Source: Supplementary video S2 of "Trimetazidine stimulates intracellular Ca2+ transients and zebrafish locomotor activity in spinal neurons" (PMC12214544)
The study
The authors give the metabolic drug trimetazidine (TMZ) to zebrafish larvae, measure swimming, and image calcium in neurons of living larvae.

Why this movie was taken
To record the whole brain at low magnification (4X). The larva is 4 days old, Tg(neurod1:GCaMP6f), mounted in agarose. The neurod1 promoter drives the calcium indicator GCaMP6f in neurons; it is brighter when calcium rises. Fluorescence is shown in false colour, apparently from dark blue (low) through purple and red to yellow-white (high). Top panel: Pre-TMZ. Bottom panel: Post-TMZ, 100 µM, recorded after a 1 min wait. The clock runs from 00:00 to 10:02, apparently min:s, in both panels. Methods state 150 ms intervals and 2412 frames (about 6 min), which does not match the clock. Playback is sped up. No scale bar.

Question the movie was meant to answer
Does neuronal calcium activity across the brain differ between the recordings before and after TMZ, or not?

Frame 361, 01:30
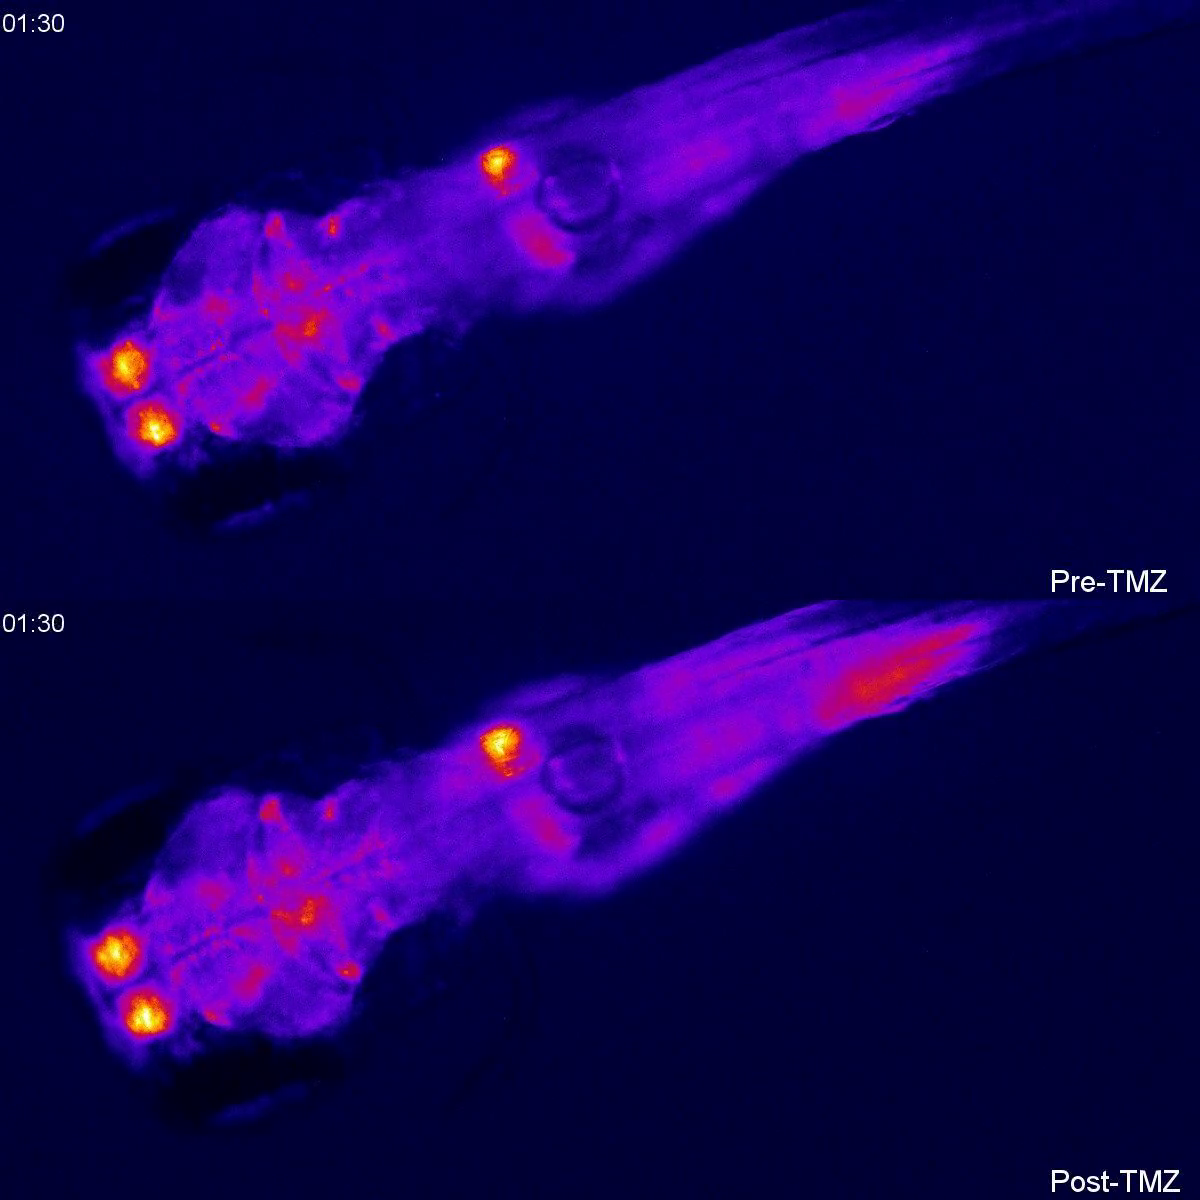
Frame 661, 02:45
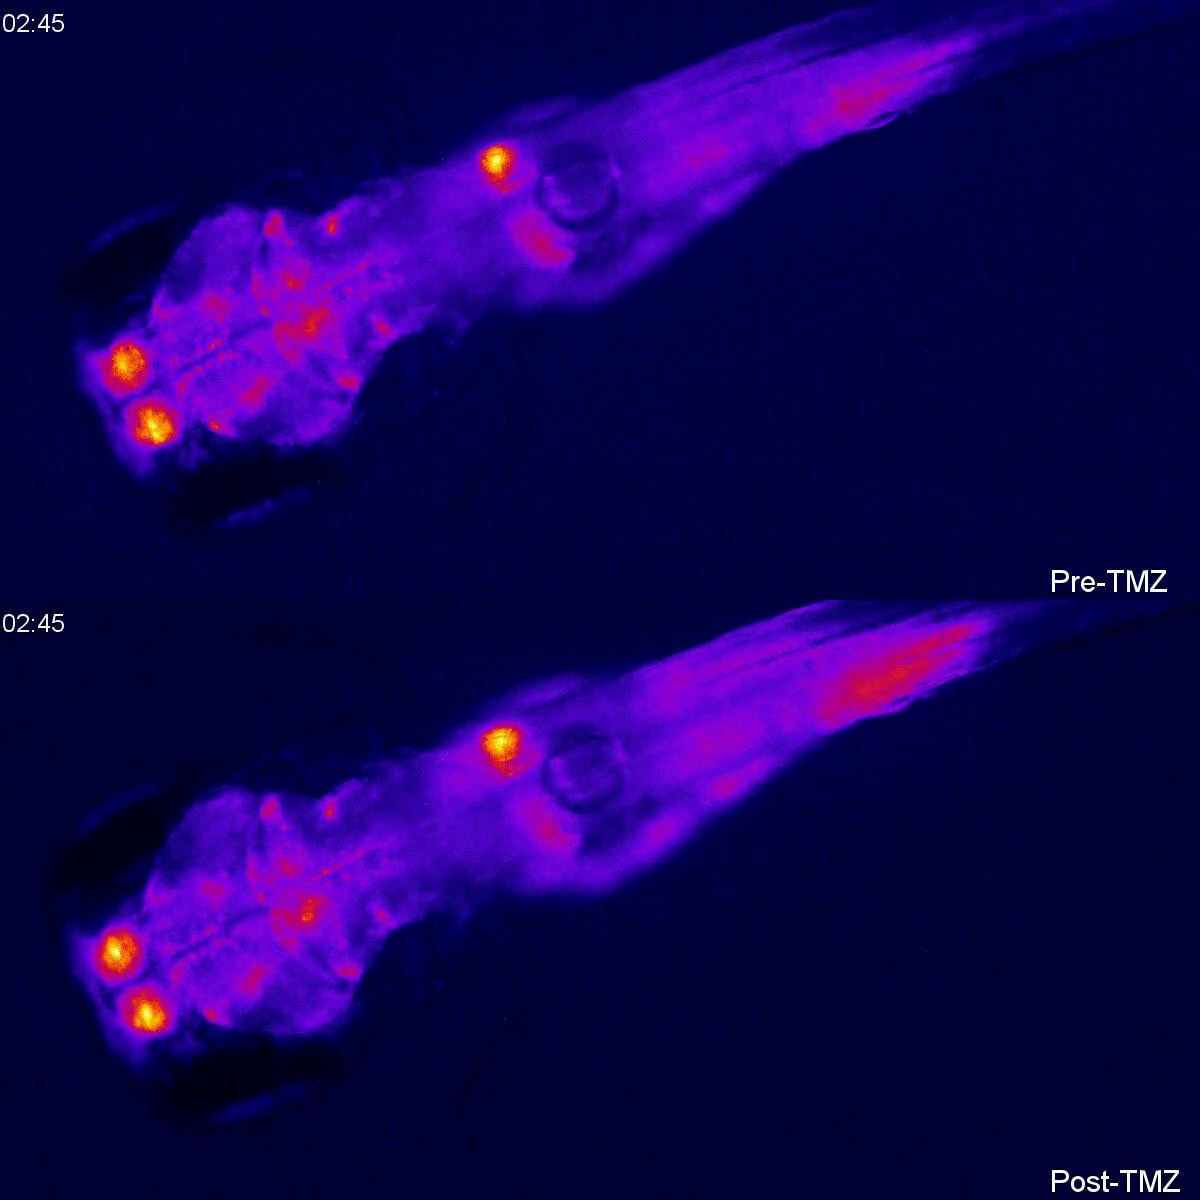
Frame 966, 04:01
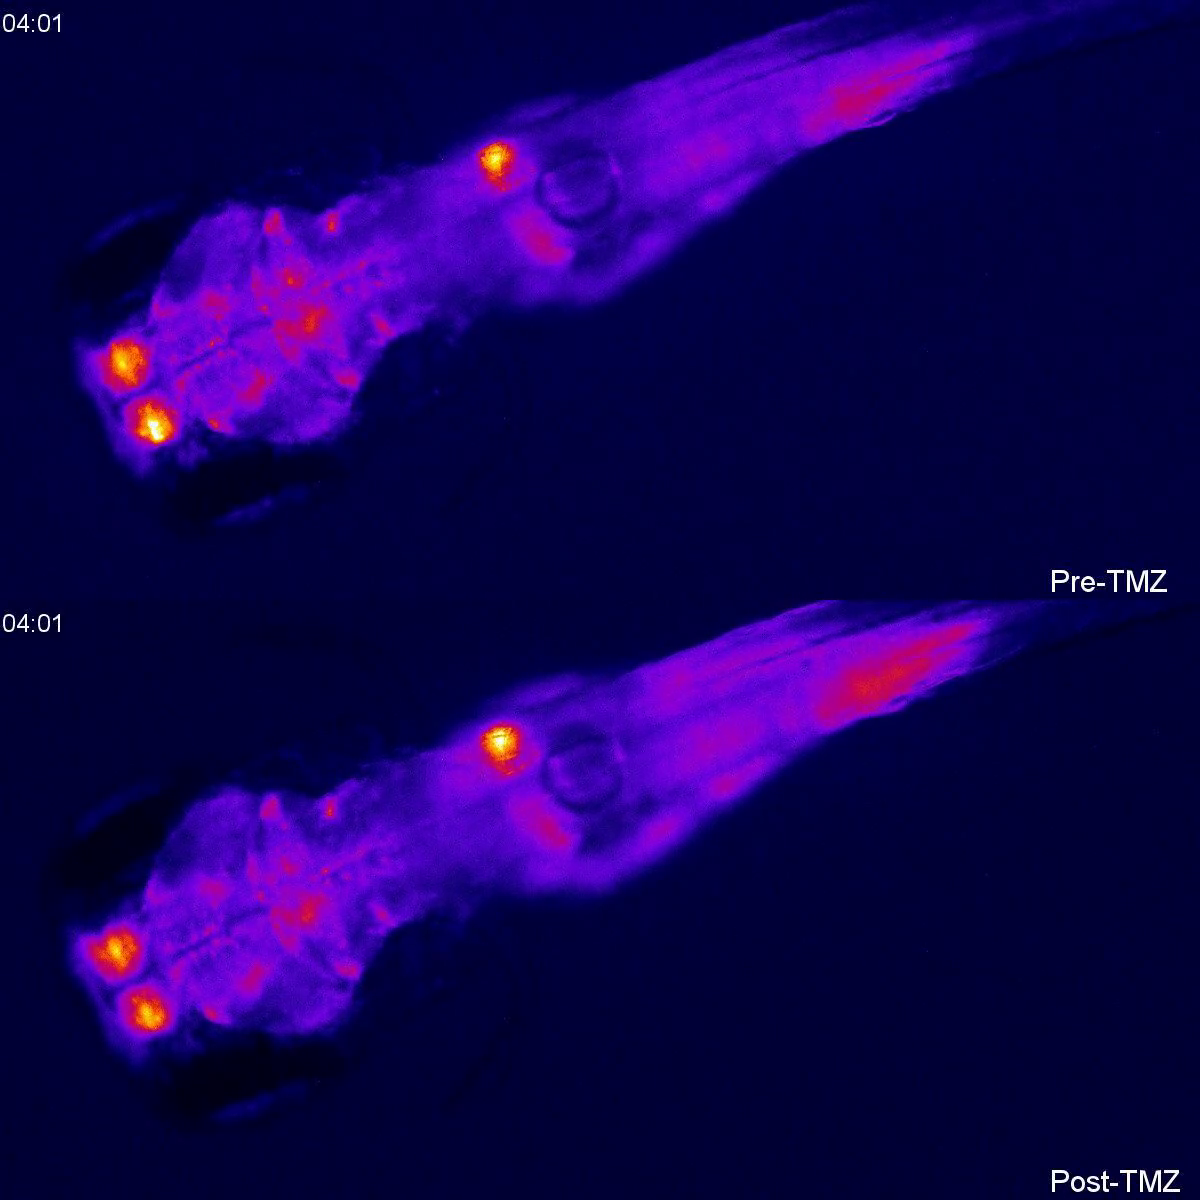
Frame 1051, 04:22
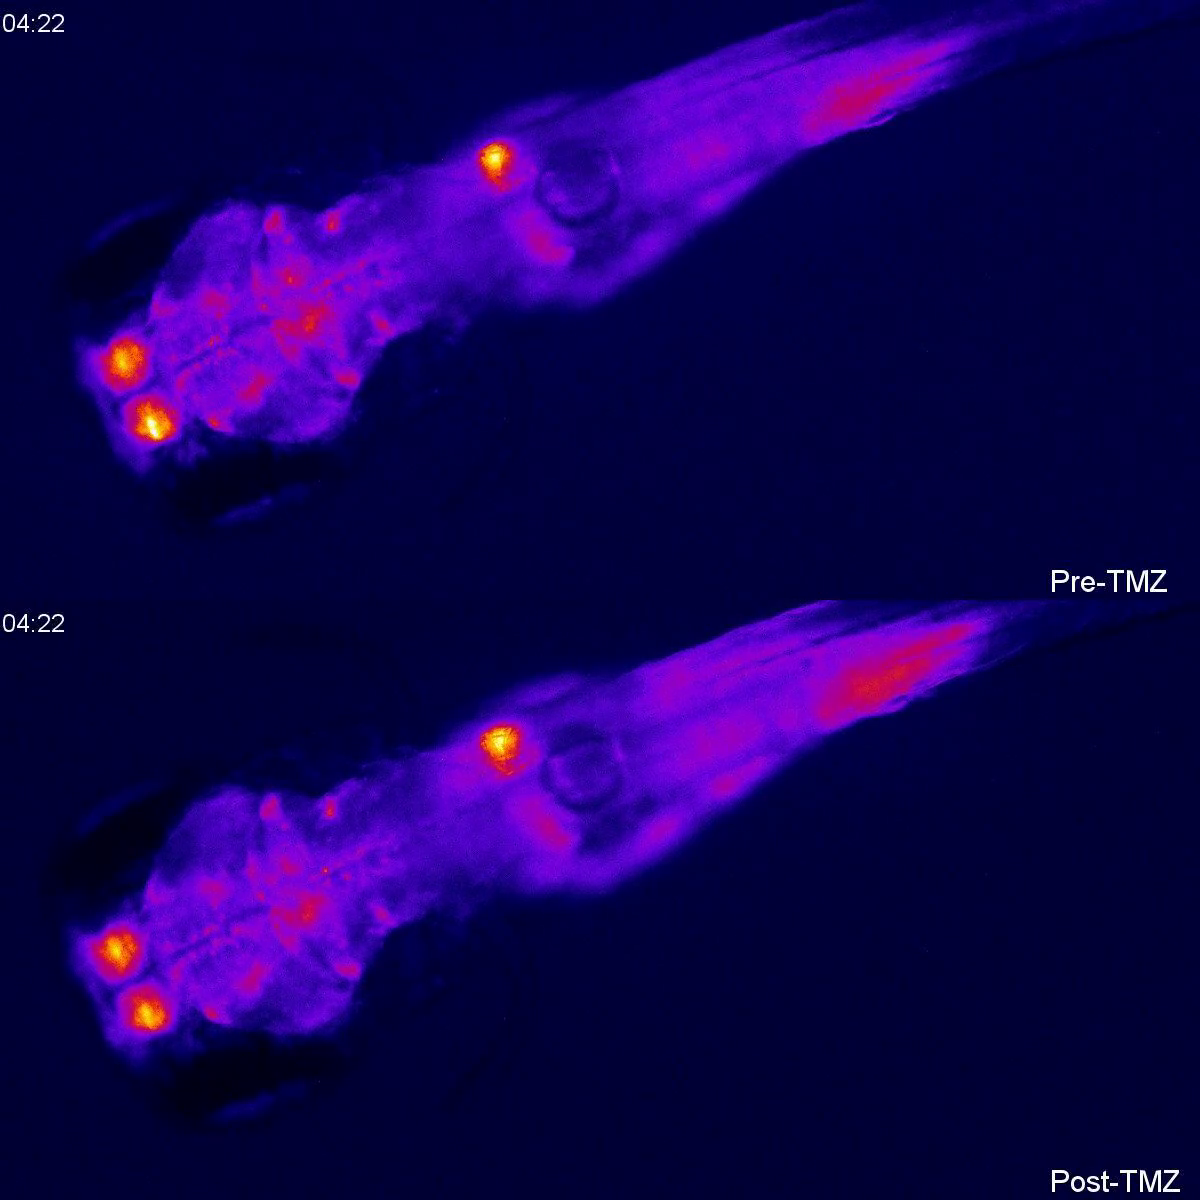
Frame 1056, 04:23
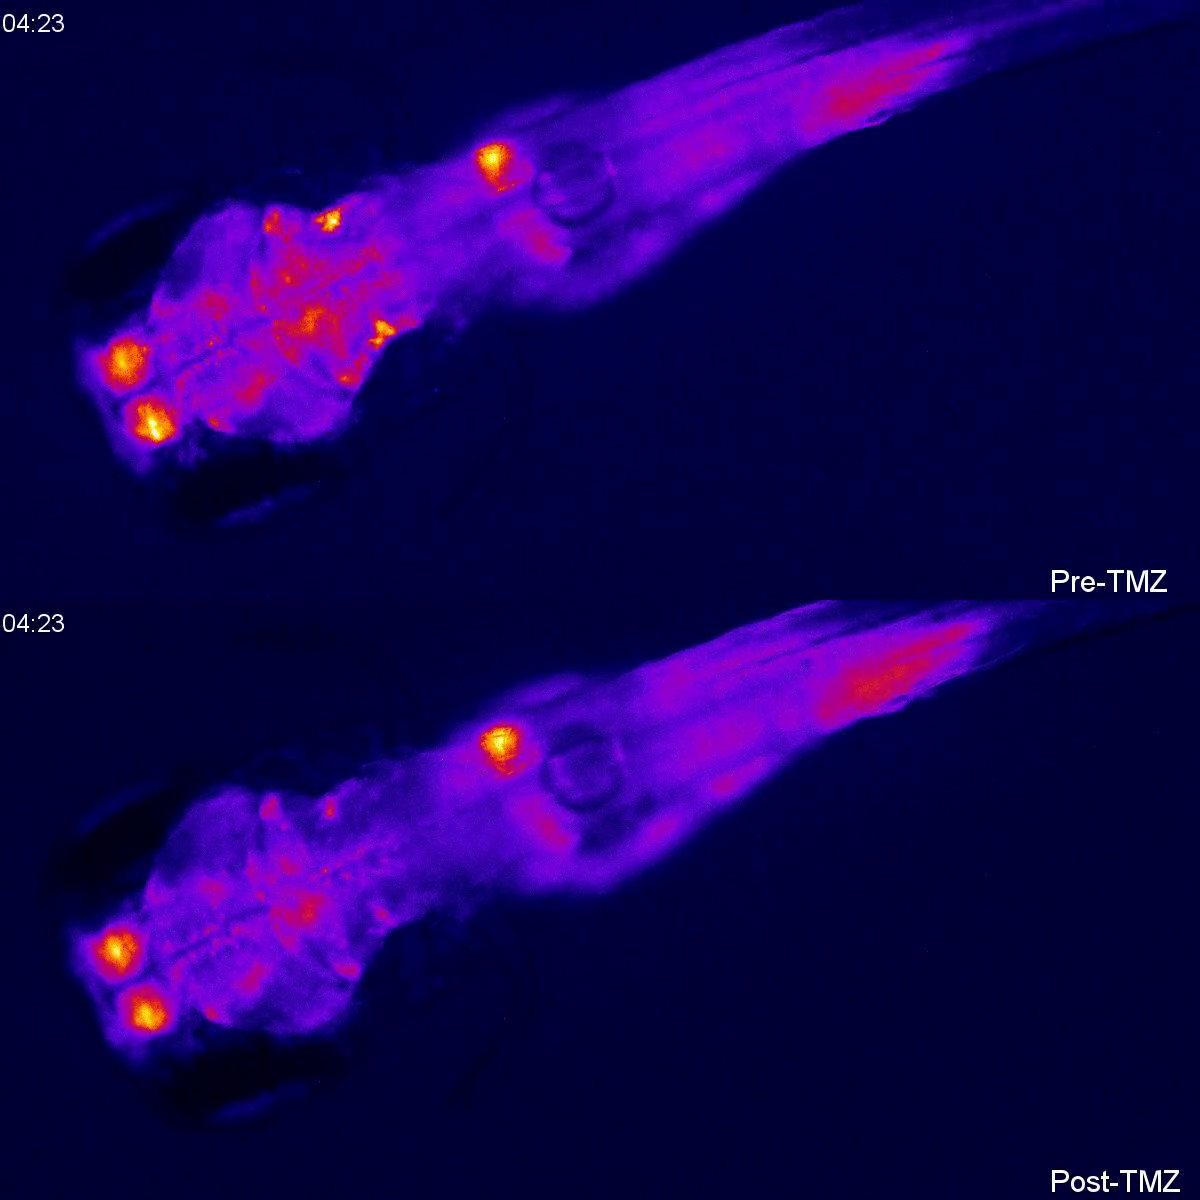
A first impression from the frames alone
Post-TMZ bursts differ in shape and spatial weighting, suggesting a different motor mode rather than a scaled-down pre-TMZ burst. Frames: pre-TMZ bursts (01:07, 04:23, 05:07, 06:28, 08:50) rise within about a second, involve hindbrain and cord junction about equally, and begin to fall soon after. Several post-TMZ bursts (01:30, 03:37, 06:45) hold or climb for three to four seconds. They are strongest at the cord junction (about 27-30%, against 10-20% or slightly more in the hindbrain), with almost no rear lateral spots and little or no body jolt. Burst number is similar (five and six). Inference: the pre-TMZ events may be struggles or startle-like bursts and the post-TMZ events weak, prolonged swim-like drive, so the larva may have changed behavioural mode rather than lost excitability. The sharp 07:13 burst post-TMZ is a partial exception. One larva recorded in sequence cannot separate TMZ from fatigue, habituation or time.

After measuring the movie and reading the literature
After the drug, brain bursts change pattern
In one zebrafish larva, all six large hindbrain bursts recorded after trimetazidine were weighted towards the hindbrain-spinal cord junction and nearly skipped the lateral cell clusters, unlike all five before it, and most lasted longer; with no untreated control the drug cannot be named as the cause.

No vehicle, washout, reversed order or tail recording exists for this movie, so what the larva was doing and whether TMZ caused the change are untested. What follows is one fish, five large bursts before and six after.

The first reader's central point holds. With false colour converted to intensity and the panels aligned, the lateral hindbrain rises 41-72% in pre bursts and the cord junction 34-56%; post values are 9-20% and 13-35%. The lateral/cord ratio is 0.91-1.59 in 5 of 5 pre bursts and 0.54-0.72 in 6 of 6 post. It stays apart one sample later (1.18-2.07 against 0.52-0.63), so neither signal size nor decay phase explains it easily. Two rear lateral sites, chosen from pre data, are nearly silent in 6 of 6 post bursts.

The timing and movement parts are weaker. Four of six post bursts are wider at half maximum than every pre burst; deconvolution extends drive in five, but three on a stricter threshold, with a kernel taken from the pre bursts. A jolt is clear in 4 of 5 pre and 0 of 6 post bursts; the exception has the strongest lateral signal.

Some measurements speak against two clean classes. Whole-map correlations overlap between sessions. Small transients, seven before and two after, do not show the shift. A slight tilt remains possible, since image correlation is lower across the boundary than within pre.

Other movies agree in part. In the hindbrain movie events become smaller and less lateral, but the width difference mostly disappears at matched size and the ratio drifts within post. In the spinal movie, 6 of 6 pre events are large jolts; 29 of 45 early post events move under 1 px, and 3 of 4 late ones are large again. A changing balance of motor output is thus reasonable; graded weakening of one output is a close rival.

The paper reports no brain-wide increase. Fig. 3B shows the lower, wider post peaks and Fig. S1B a non-significant longer duration, p=0.08, without regions or burst types. That hindbrain recruitment differs between swim and struggle is known; new is only its possible appearance around TMZ exposure. The deciding test is vehicle and washout larvae with tail tracking, scoring ratio and duration per burst.

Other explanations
1. One strength axis: weaker output fails to recruit lateral cells and movement feedback, with no change of mode. About 33%. For: all post bursts are weaker and jolt-free, map correlations overlap. Against: 4 of 6 are wider and 07:13 is post-like in space though sharp; small pre transients keep a ratio near 1, but are noisy.
2. Same event scaled down through a non-linear indicator. About 8%. Against: ratio differs at matched size and decay against decay (1.18-2.07 vs 0.52-0.63). For: late, tiny post tails reach 0.8-1.2 in one burst (326).
3. Movement, focus, tilt or display. About 9%. Against: regional baselines agree within about 6% between late pre and early post, sharpness 4.52 and 4.59, lateral signal outlasts the jolt. For: drift in pre (about 7 half-resolution px) and image correlation 0.963 across the boundary against 0.991 within pre, so a tilt change is possible.
4. Cause is time, habituation, light or pipetting, not TMZ (applies to any of the above): not excluded. For: the ratio also declines within post here (0.72 to 0.56) and in the hindbrain movie. Against a purely gradual cause: no pre trend and a step at the boundary.

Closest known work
Nearest opened: PMC10545542 (passages): larval zebrafish with tail tracking; forward swims separated from escape/struggle, medial medullary V2a neurons sustained in forward swimming and scaling with oscillation number. Same: hindbrain recruitment depends on motor type. Differs: no drug, cellular imaging, behaviour recorded. Left as new: only that such a shift in regional weighting appears between the pre- and post-TMZ sessions.
PMC12214544 (source, opened): same recordings, no regional or burst-type analysis.
PMC6134141 (passages): struggles recognised and excluded; medial stripe locked to swims.
PMC7618495 (passages): reticulospinal modules differ by swim type; escapes excluded.
PMC6947483 (passages): lateral-line efference copy in fictive swimming; bears only on what the lateral sites could be.
PMC11697752 (abstract only): muscle recruitment ordered by movement strength; supports the graded rival.
No TMZ paper on motor pattern found (one search).

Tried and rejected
Indicator scaling alone. Loss of focus or display rescaling at the boundary. Small transients as a hidden post-like class: not supported in either session. Whole-map correlation as a class separator: overlapped. Longer duration in the hindbrain movie: mostly gone at matched size. A jolt in every pre burst: only 4 of 5 clear.

